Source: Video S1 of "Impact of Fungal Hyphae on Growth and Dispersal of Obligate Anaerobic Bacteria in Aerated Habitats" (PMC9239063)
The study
The authors grow the filamentous fungus Coprinopsis cinerea (strain AmutBmut) in air-exposed microcosms, map oxygen around it, and test how its hyphae affect an obligate anaerobic soil bacterium, Clostridium acetobutylicum.

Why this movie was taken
It belongs to the basic oxygen mapping of the fungus alone, without bacteria. A small piece of fungus (under 1 mm) was grown for 48 h at 30°C on a 1 mm thick agarose pad, which was then flipped onto a planar oxygen optode under ambient air. Recording began immediately after placing the pad. The single panel is a false-colour oxygen map, not a picture of the hyphae. Colour bar, % air saturation: white 105 to 123, light yellow 87 to 105, dark yellow 69 to 87, orange 51 to 69, red 33 to 51, purple 15 to 33, blue -3 to 15, black below -3. Field about 1.8 by 2.5 mm; scale bar 100 µm. The printed clock runs from 0 to 435 s over 30 frames (about 15 s each); the methods instead state 30 s intervals for 15 min.

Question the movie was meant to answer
Does oxygen at the optode around the fungal inoculum change after the pad is attached, and if so how fast and where?

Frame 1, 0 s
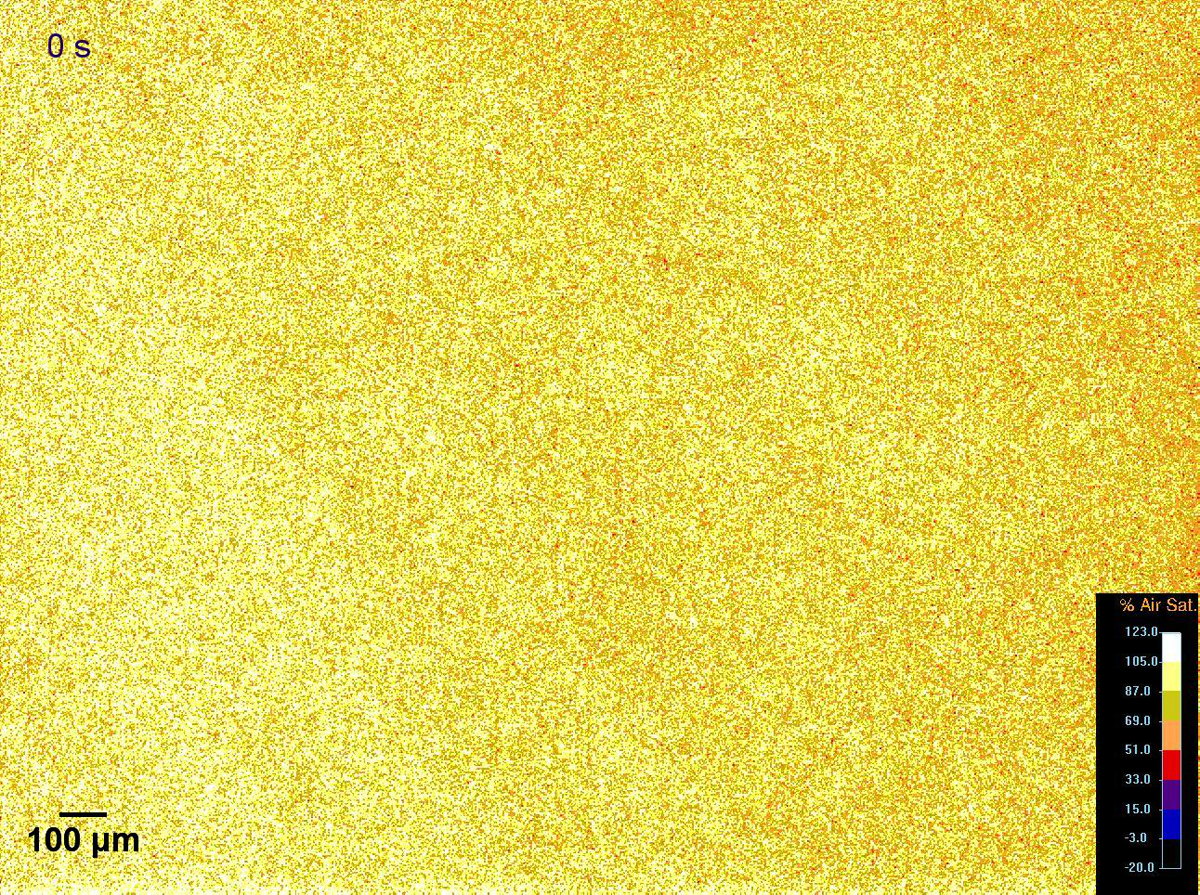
The living part of this system is a young mycelium of Coprinopsis cinerea, a basidiomycete that has spent 48 h growing from a small inoculum across agarose. Its hyphae are septate tubes whose mitochondria pass electrons to oxygen, supplying ATP for tip growth, wall synthesis and transport. While the colony faced the air, oxygen could reach it across little more than a surface film. Flipping the pad traps the hyphae between the optode and 1 mm of agarose, so oxygen must now diffuse through the gel or in from its edges, which over that distance takes minutes. The experiment tests whether respiration outruns this resupply; if it does, oxygen should fall first where hyphal biomass is densest.

At 0 s the mycelium has not yet drawn down the oxygen at the sensor: most of the field reads about 69 to 105% air saturation, and no depleted patch marks the inoculum. Oxygen is modestly lower toward one side, where more readings fall to 51 to 69%. That could be early consumption by nearby hyphae, but uneven illumination or optode calibration could produce the same slope, and the pixel-to-pixel scatter is mostly sensor noise. The hyphae themselves are invisible here, so only a change over time can separate these.

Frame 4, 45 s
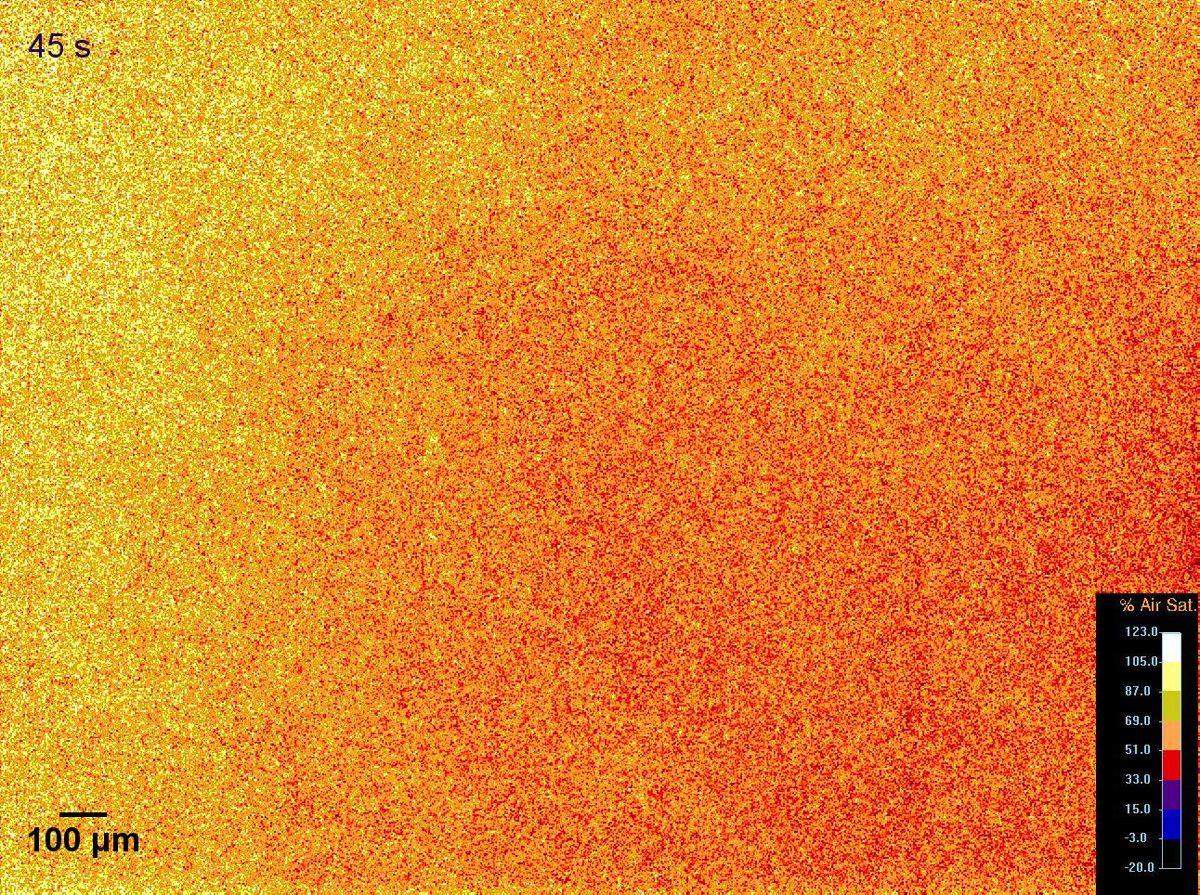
The mycelium is now probably respiring oxygen faster than diffusion can replace it. Within 45 s much of the field falls from roughly 69 to 105% to about 33 to 69% air saturation, a loss of around 30 percentage points in its middle, with the fall well under way by 30 s. Growth is far too slow to explain this. More likely, hyphal mitochondria keep consuming oxygen as before while resupply has been cut.

The loss already has a rounded shape. The middle of the field and the edge beside it lose about 30 points, but one end of the side that started lower loses only about 17, and the far corner of the opposite side about 10. Fixed uneven illumination cannot produce this fall. Because the loss does not follow the initial slope, that slope looks less like early consumption and may be largely optical. Dissolved oxygen diffuses several hundred micrometres in this time, which would blur individual hyphae into the broad gradient seen here. Sensor equilibration or pad cooling could add to the drop, and without a fungus-free pad their share is unknown.

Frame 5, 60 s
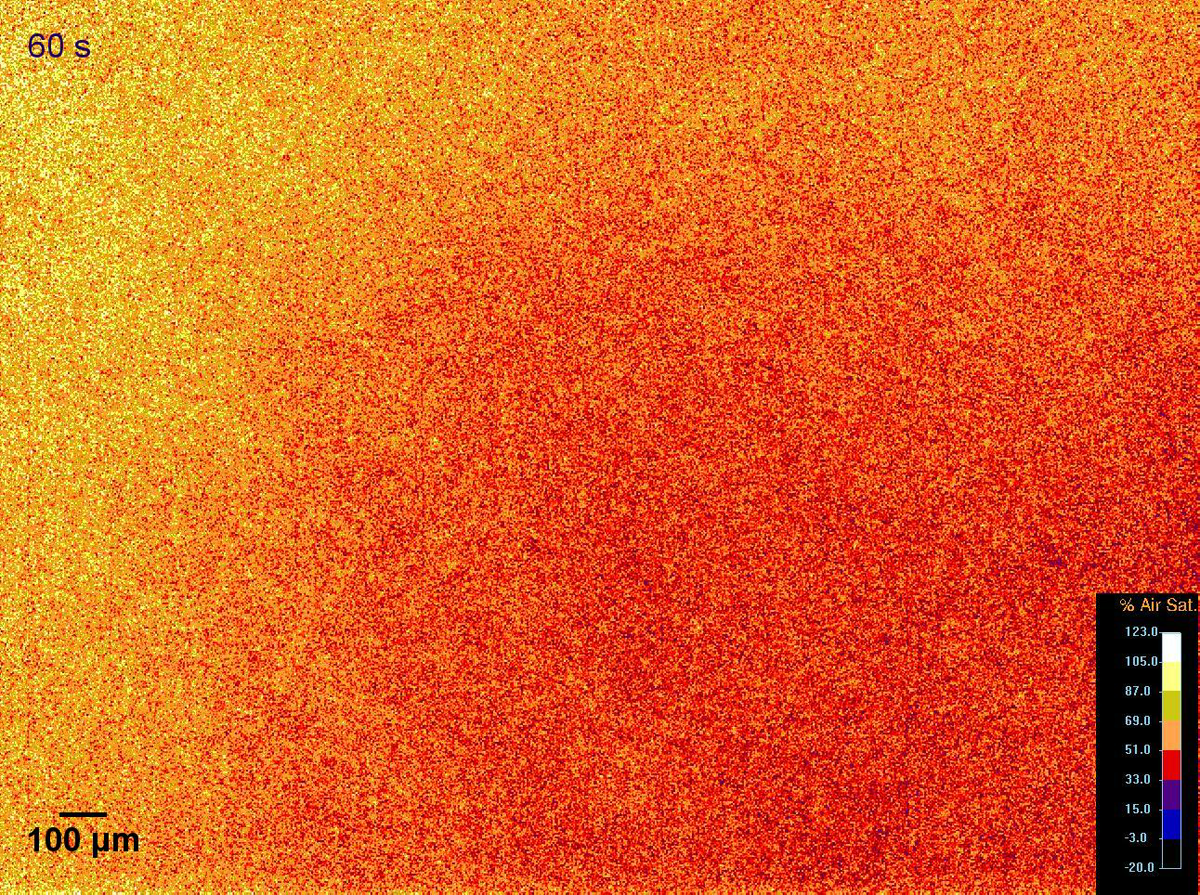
The hyphae are probably still drawing oxygen out of the gel faster than it returns. In 15 s, the middle of the field and the edge beside it slip from mostly 51 to 69% to a mix dominated by 33 to 51% air saturation, a loss of about 7 percentage points, somewhat below the average pace since the start. Mitochondrial respiration in other systems is half-maximal below 1% of air saturation (human cells, PMC7072730), and a similar value is used to model fungal pellets (PMC11718433), so oxidases would not yet be expected to slow. A sensor or temperature transient would more likely level off, so the continuing fall weakens that explanation without excluding it.

The fastest loss, about 10 points, now lies along the flank facing the better-oxygenated side, so the depleted zone spreads that way, while the far corner keeps most readings above 69%. Diffusion toward a strong sink, plus local uptake by sparser hyphae, could produce this. A rounded low zone is emerging inside the field, with better oxygen on several sides, so the main respiring mass probably lies within or just below the mapped area. It is too broad and diffuse to be an outline of the inoculum.

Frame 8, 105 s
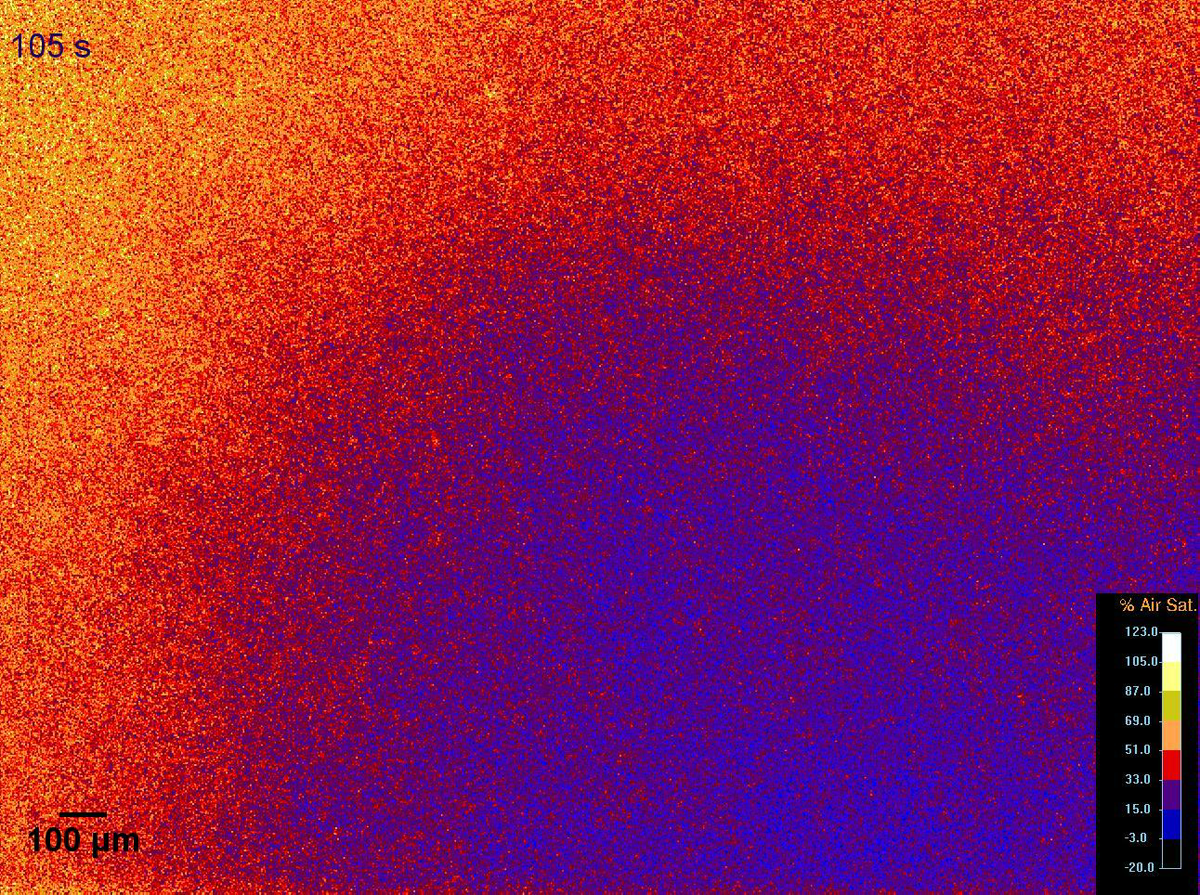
The mycelium has probably drawn oxygen down to hypoxia around its main respiring mass. In 45 s the most depleted region falls from roughly 45% to about 20% air saturation, where most readings lie at 15 to 33% and at most a quarter lie below 15%, so anoxia is not established. The fall runs at about 8 percentage points per 15 s, modestly slower than the 11 or so of the first 45 s. That fits oxidases that are still nearly saturated, with steeper gradients starting to draw more oxygen inward. Sensor equilibration or cooling should have tapered off, making either a weak explanation for so large a loss.

The depleted zone now has a clear but diffuse rounded border, beyond which oxygen remains mostly near 33 to 69%, with some readings up to 87% in the far corner. At well over 1 mm across, it exceeds the inoculum, so it probably combines the inoculum, outgrown hyphae and a diffusion halo. Part of the edge that was lowest at first now holds more oxygen than the middle, at about 45%, which confirms that the initial slope did not mark the main sink.

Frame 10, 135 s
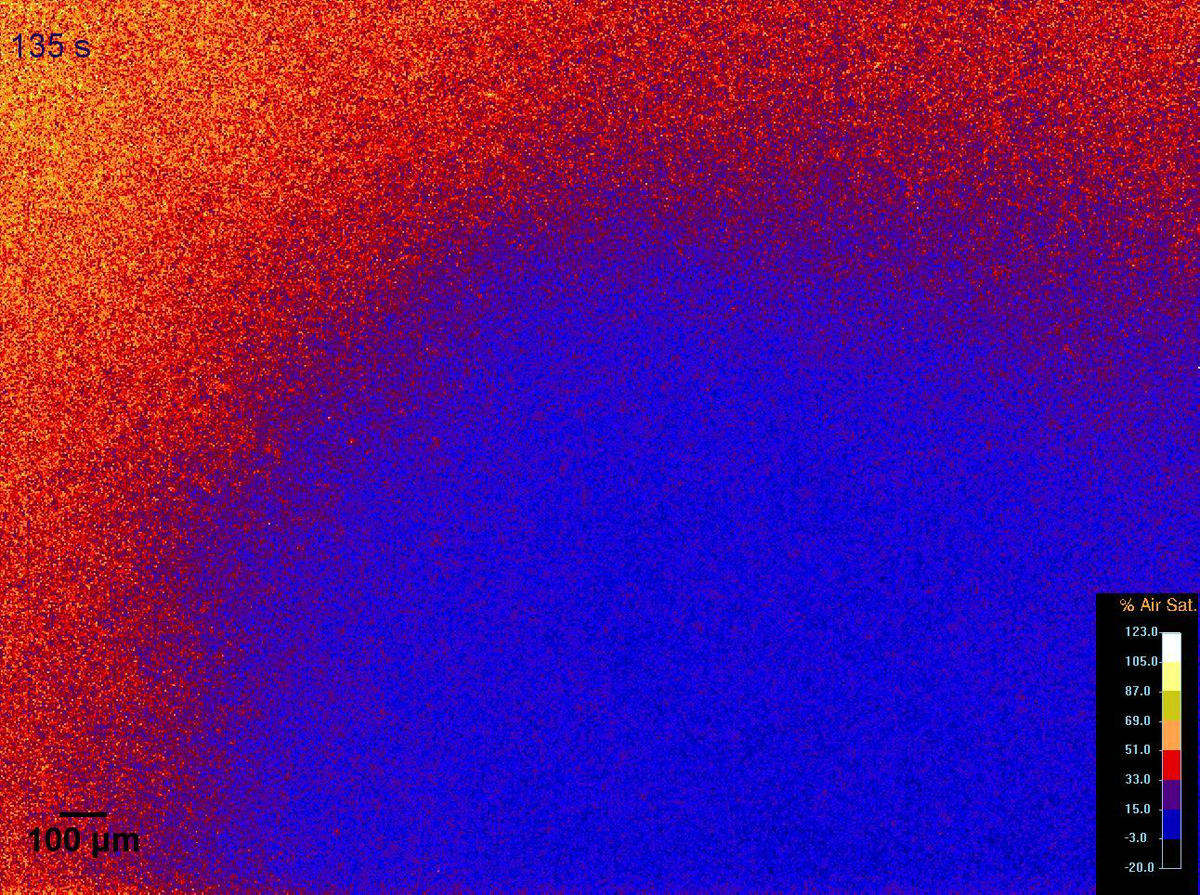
The mycelium has probably used up most of the oxygen around its main respiring mass. Readings there now fall almost entirely in the -3 to 15% air saturation class. The zone that was mostly at 15 to 33% at 105 s has largely become this near-anoxic zone, more than 1.5 mm across and running out of the field. Scatter shrank as oxygen fell, as expected of quenching-based optodes, so the low values are firmer than before. The single display class hides where within -3 to 15% they lie, and true zero is not proven.

Over these 30 s the core and the zone's inner margin lose most, about 13 to 16 percentage points, while the outer flanks lose about 7 to 11. The core's fall slows only in the last 15 s, when little is left to lose. Two causes probably combine then: oxidases in the core may be becoming oxygen-limited, and steeper gradients pull more oxygen inward. Outlying hyphae probably add to the flanks' loss. The far corner still reads about 54%, so depletion remains local. Any metabolic switch, such as fermentation, would be invisible here.

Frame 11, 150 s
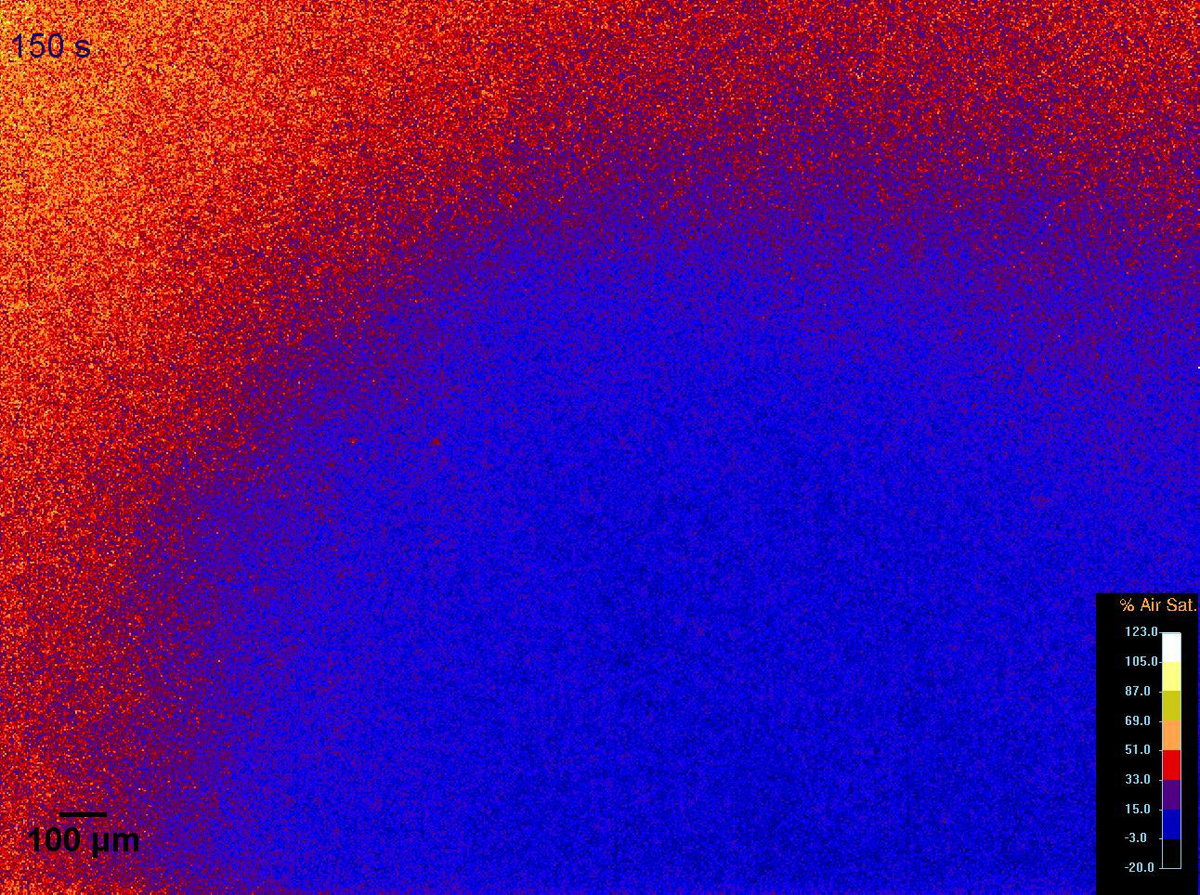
The mycelium is probably now taking most of its oxygen from the surrounding gel, because little is left in the core to remove. The core barely changes, staying within the -3 to 15% class, while this near-anoxic zone widens on every visible side by roughly 70 to 140 µm in 15 s. Its margins lose only about 4 to 5 percentage points, slightly slower than before, and the far corner slips to about 51%.

Hyphal tips cannot extend this fast, so the advancing border is a contour of falling oxygen, not a growing colony margin. Diffusion covers a couple of hundred micrometres in this time, so inward flux toward the core could drive it alone; outlying hyphae may contribute. The slowing fits core uptake becoming limited by supply: oxidases can consume only what diffuses in. The plateau cannot prove that, since the scale bottoms out near zero and hides the flux.

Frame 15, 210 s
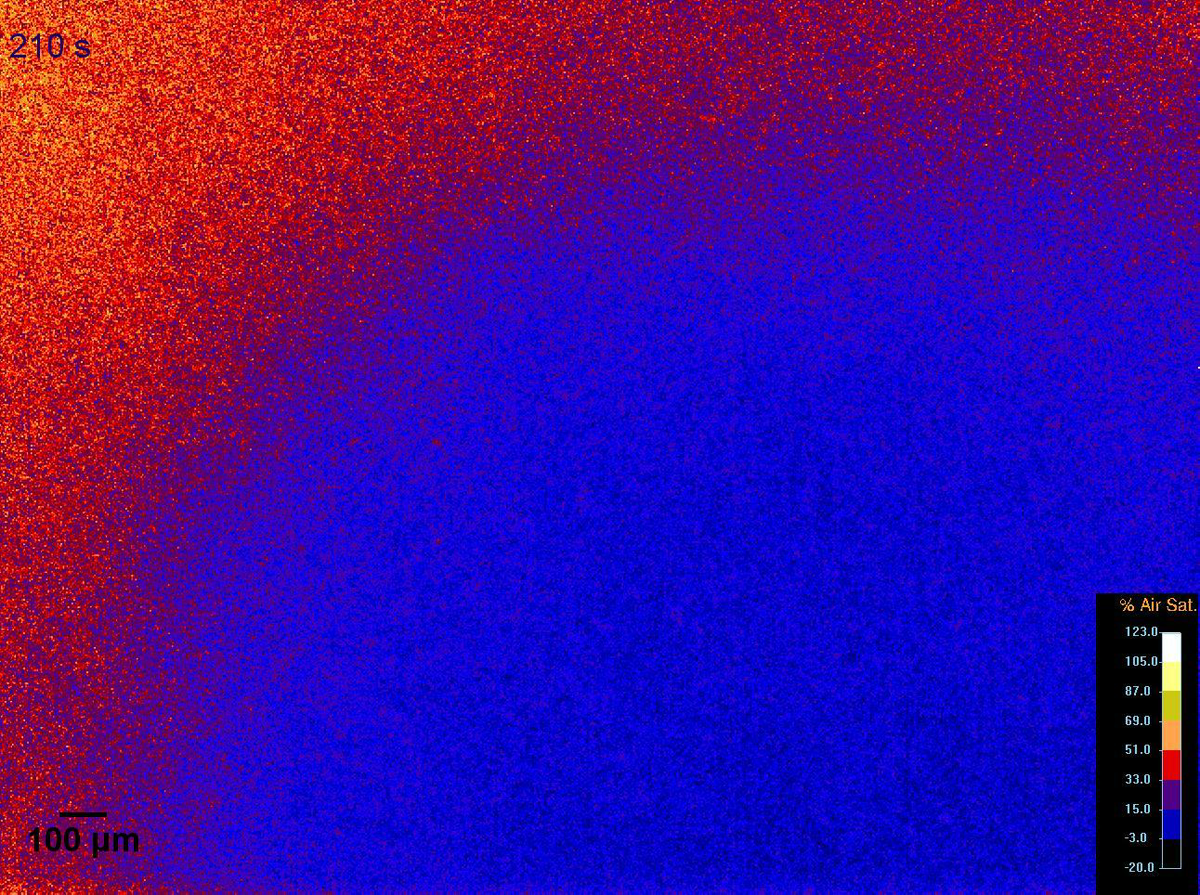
The mycelium is probably approaching a balance between oxygen use and inward diffusion around most of the low zone, while still draining the gel strongly on one flank. Over 60 s the core stays within the -3 to 15% class. The near-anoxic border advances most, by roughly 115 to 270 µm, on the outer flank of the side that started lower, where readings of about 15 to 33% slip below 15%. Elsewhere it advances only about 30 to 85 µm, and the far corner loses a couple of points, to about 49%.

This asymmetry weakens my suggestion that inward flux to a compact core could explain the spread alone. More hyphae on the late-draining flank, or faster resupply on the others, would fit better, but the map cannot distinguish them. By now, oxygen entering the pad's air-facing surface has had time to cross much of the 1 mm gel, so resupply may be starting to offset respiration.

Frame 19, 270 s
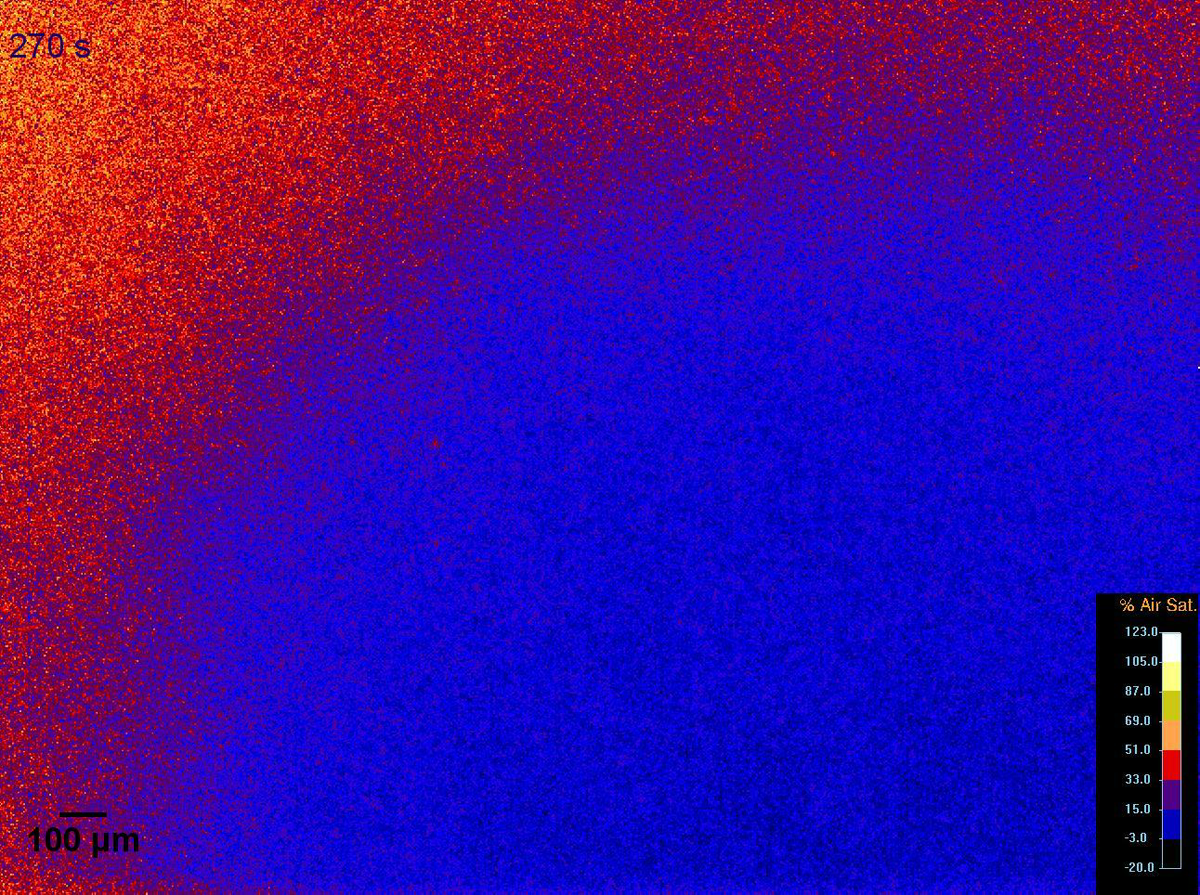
The mycelium is probably nearing a standoff in which its oxygen uptake is almost matched by diffusion through the gel. Over 60 s the near-anoxic border creeps outward by only about 20 to 45 µm on the late-draining flank, a fraction of its previous pace. The flank facing the better-oxygenated side shifts by at most about 30 µm, and the far corner stays mostly at about 40 to 60% air saturation.

The core remains within the -3 to 15% class, although diffusion has by now had time to carry oxygen in from both the richer side and the air-facing surface. Because the core does not recover, hyphae there are probably still consuming incoming oxygen; had respiration stopped, it should refill. Core hyphae therefore probably respire at a rate set by supply. Resupply across the gel takes several minutes, so it could explain the slowing, but sparse biomass at the margin would look similar.

